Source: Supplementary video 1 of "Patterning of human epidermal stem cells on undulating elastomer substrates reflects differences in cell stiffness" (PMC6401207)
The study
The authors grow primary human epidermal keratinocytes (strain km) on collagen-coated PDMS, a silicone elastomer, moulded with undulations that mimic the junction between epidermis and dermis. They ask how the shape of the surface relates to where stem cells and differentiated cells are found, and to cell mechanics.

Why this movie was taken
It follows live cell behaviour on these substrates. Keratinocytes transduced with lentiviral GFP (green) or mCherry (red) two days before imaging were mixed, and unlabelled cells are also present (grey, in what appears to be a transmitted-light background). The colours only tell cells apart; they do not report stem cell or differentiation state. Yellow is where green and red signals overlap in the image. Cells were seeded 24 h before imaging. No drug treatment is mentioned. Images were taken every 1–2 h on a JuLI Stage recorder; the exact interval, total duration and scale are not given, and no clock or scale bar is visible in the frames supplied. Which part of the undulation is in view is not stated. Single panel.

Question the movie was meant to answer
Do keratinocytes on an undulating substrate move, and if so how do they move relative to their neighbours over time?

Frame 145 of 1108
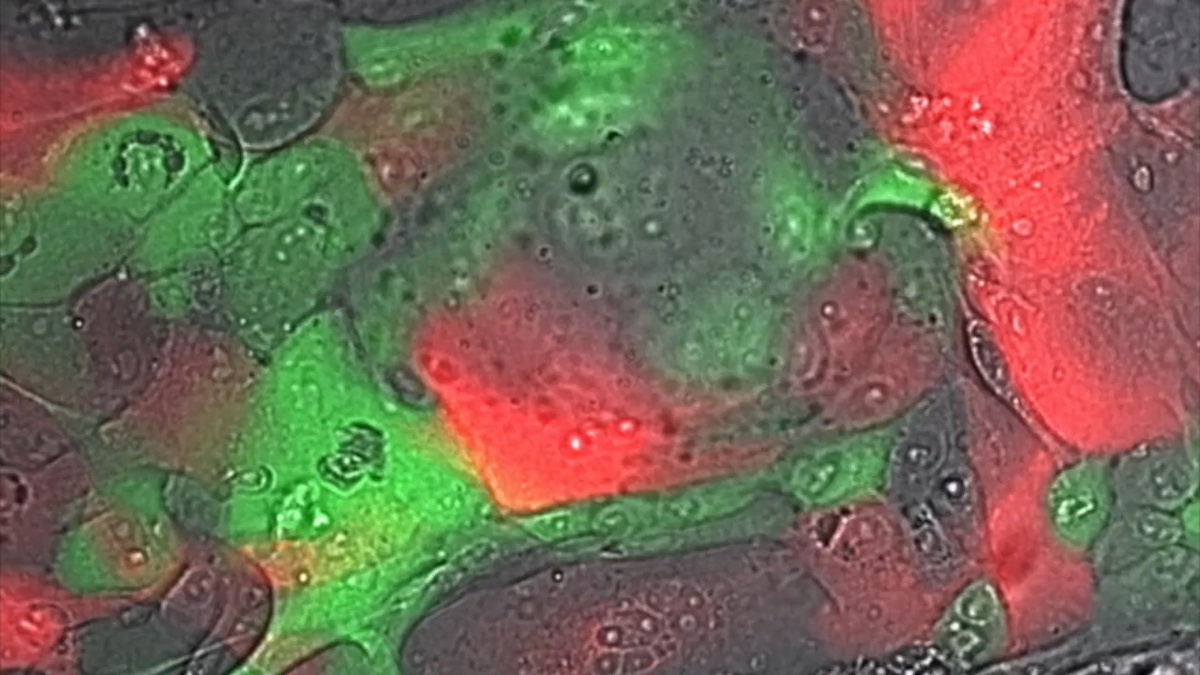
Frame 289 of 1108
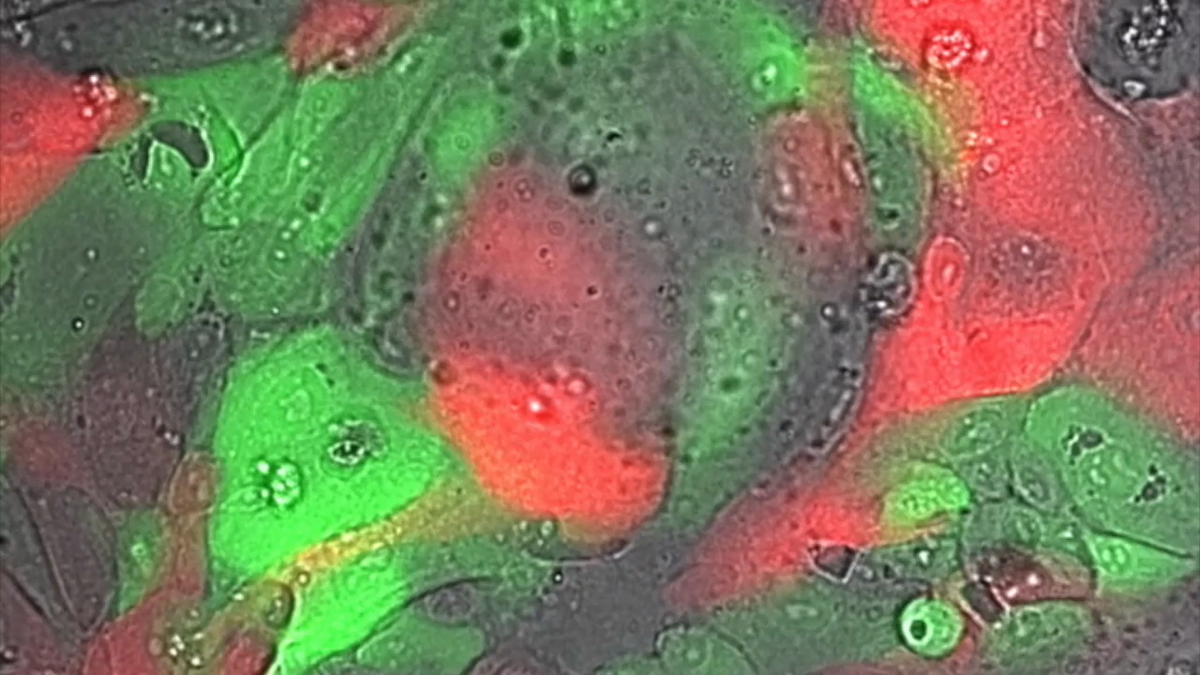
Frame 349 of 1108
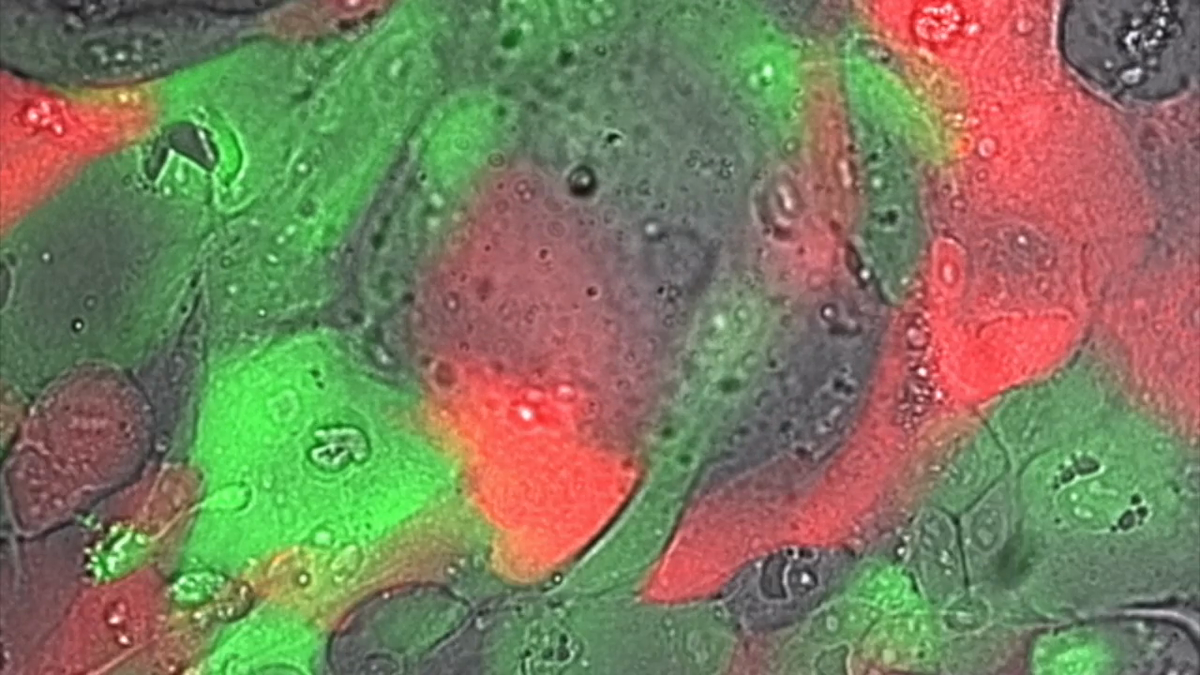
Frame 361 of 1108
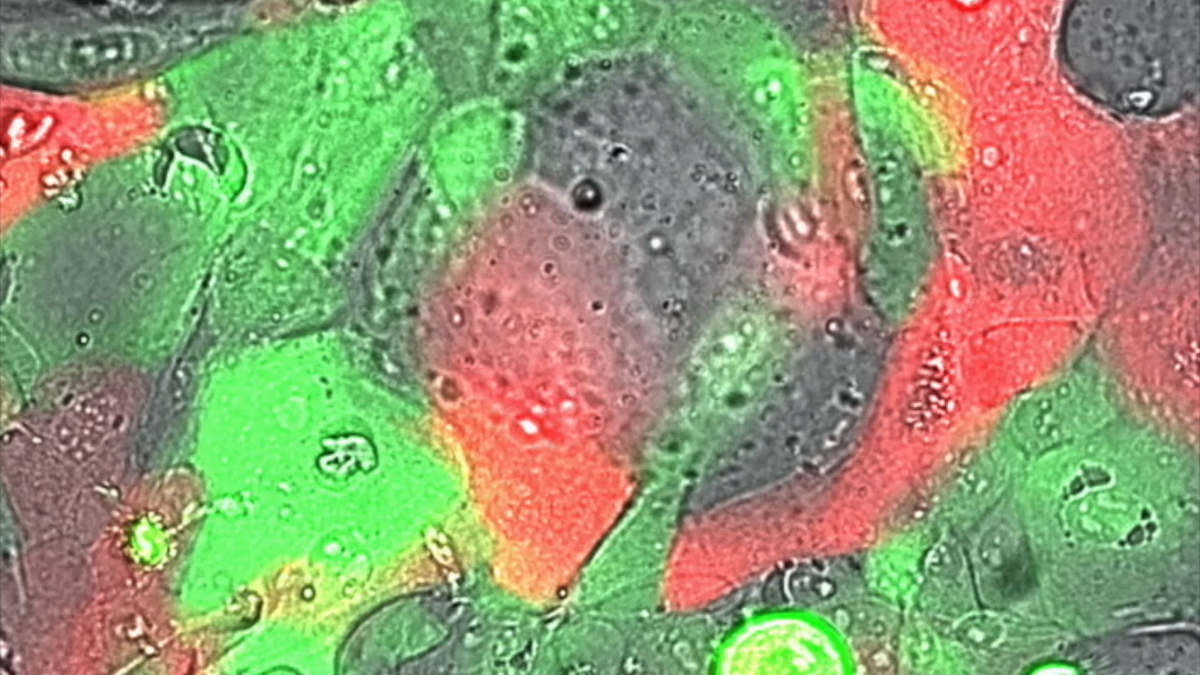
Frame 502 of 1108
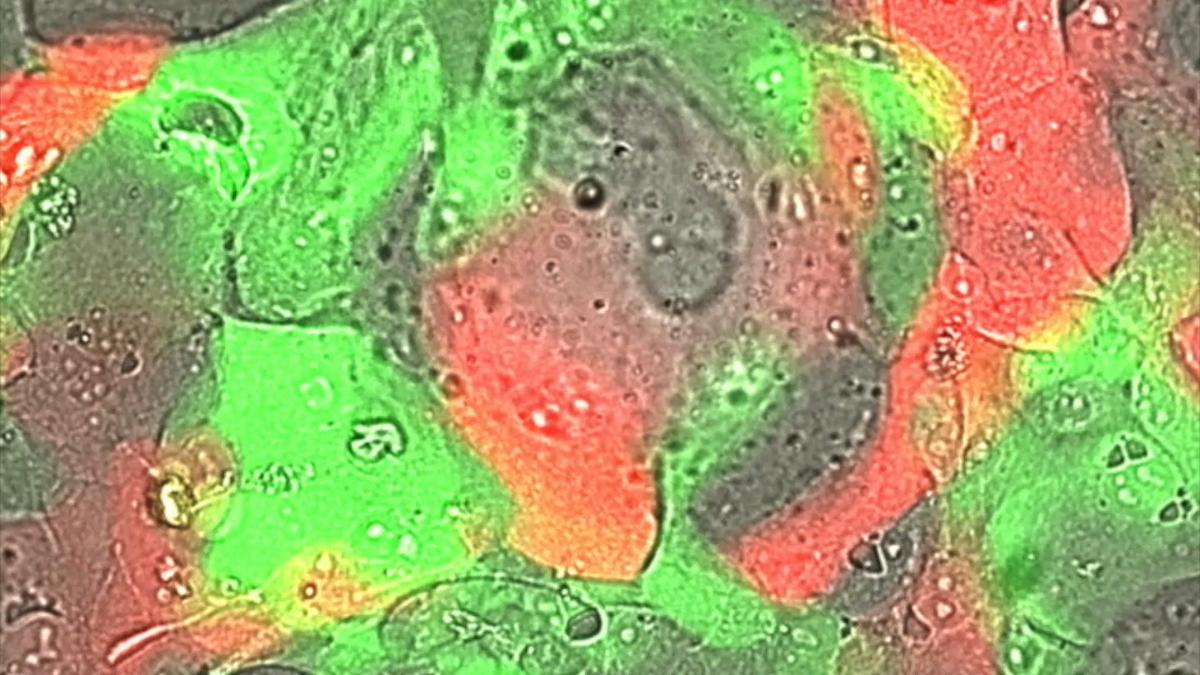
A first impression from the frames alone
A large mCherry-poor oval shrinks to a small compact body. Seen: by 126 a granular oval with weak mCherry signal and a bright central dot lies in the domain. It shifts with the cells until about 289 and is then nearly stationary. It becomes less distinct around 502-565, leaving a small eye-shaped body by about 646-691 that stays in place. Known: untargeted mCherry usually enters nuclei, so a large dim oval is not the expected look of a nucleus. Inference: it could be an unlabelled cell engulfed or pressed into the domain and then degraded, or an enlarged nucleus condensing during terminal differentiation. A thin region that later fills in is the simplest alternative. The refocus near 359 makes identity across that step less certain.

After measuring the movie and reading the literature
Dim patch around a nucleus, not a shrinking body
In one skin cell, a dim red oval that seemed to shrink into a small eye-shaped body is better read as two things: a dim patch around the nucleus that later brightens, and the cell nucleus itself, which can be followed from before the patch was clear.

The test that would decide this, a z-stack with membrane and DNA labels, cannot be run on this movie, and the whole case is one cell. Within that limit, the claim that a dim oval shrinks into a compact body does not hold.

A nucleus with a bright nucleolus is already visible in transmitted light by frames 55-103, while the dim zone is only forming. The nucleolus was followed in 89 of 89 acquisitions. Its largest step, 11.7 pixels, falls at the frame 359 display change. No rival bright spot competes in the 49 acquisitions to frame 627; 16 later ones are less certain. Tracking forward and back returns to the starting point, which only 18 of 279 other bright spots do, though most of those are faint texture. The late eye-shaped body is this nucleolus in a lens-shaped outline.

The oval is a real dip in red signal. It forms as the value beside the nucleolus drops from about 110 to 63. It is about twice the nuclear width and at first off-centre by 25-30 pixels, so it is not the nucleus. Its depth is steady at frames 199-343. Whether its area shrinks before frame 359 is unresolved: the trend (rho -0.45, p 0.067) is as strong as that of a simulated halving.

The brightening has two parts. The jump at frames 359-389 is closely predicted by the display change. The later gain is not: from frame 389 to 651 the core gains 30 units while 72 similar points elsewhere have a median change of -16, and only 16 gain 15 or more. That result went against my first, display-only reading. Real filling in is therefore likely, but its cause is untested.

The simplest cause is thin or overlapped cytoplasm that fills as cells spread or slide over it; the authors describe a multilayered sheet and sliding cells. Engulfment is weakly supported, since no second shrinking body or vacuole rim was seen and the nucleus persists. A narrower late nucleus (about 47 by 45 to 55 by 28 pixels, by eye) could mean differentiation, flattening or tilt. Nuclear shrinkage in differentiating keratinocytes is already documented with nuclear labels, faster and on many cells.

All six main figures and the supplements were opened; none shows this event. The second movie is unlabelled and low-power, so repetition is untested. Nothing new is established.

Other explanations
(1) Nucleus condensing in terminal differentiation. For: the outline looks narrower late (about 47x45 to 55x28 px by eye); nuclear shrinkage is known in differentiating keratinocytes. Against: the dim oval was not the nucleus; the change is hand-read, modest, and crosses the contrast change; flattening or tilt would do. Some nuclear shape change: about 20%; the oval itself as a condensing nucleus: about 3%. (2) Unlabelled cell engulfed and degraded. For: rounded, textured dim zone that later fills, with true filling supported. Against: no second shrinking body seen, no vacuole-like rim seen, nucleolus retained, zone not unlabelled (63-75 against background near -4; out-of-focus red could contribute). About 4%. (3) Weakly labelled or unlabelled cell above or below bright ones, later covered. For: straight borders beside the zone, sliding reported, real filling. Against: no z information. About 35%, overlapping the main explanation. (4) Display effect as the whole cause of fading. For: the f359 step is predicted. Against: target +30 while 72 comparators have median -16. About 5%.

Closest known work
Nearest: PMC8184862 (opened, passages). Live rat keratinocytes with tagged nuclear proteins: 10% of EGFP-Lamin A nuclei and about a quarter of H2B-mCherry nuclei shrank rapidly, mean volume fall 68.5%. Same: nuclear shape change in differentiating layers is possible. Differs: nuclear labels and minutes, not an untargeted dye zone over days. PMC7099034 (opened, passages): cornifying cells thicken then flatten, nuclei shrink in xy; 3D with DNA dye. PMC8981897 (opened, passages): limited adhesion promotes nucleolar fusion and smaller nuclei; only loosely like the two dots at f67-103 that later look like one. PMC6695441 (opened, a check, no keratinocyte match in the terms searched; abstract): normal tissue cells can phagocytose. PMC6401207 (opened): sliding cells, flatter nuclei. Left as new: nothing established; only an unexplained slow filling of one dim zone in one cell.

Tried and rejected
My first reading, that fading was largely a display artefact, was narrowed: the f389-651 gain stands out from 72 comparators. Half-depth areas leaked on many late frames; fixed-level areas are meaningless after f359. The early-area trend test was underpowered. A sharp-edged hole in a bright GFP cell also looks filled under saturation but is vacuole-like, so a weak control. How many other mCherry nuclei have such a zone was viewed but not counted. Searches on perinuclear exclusion and overlapping keratinocytes gave nothing useful.

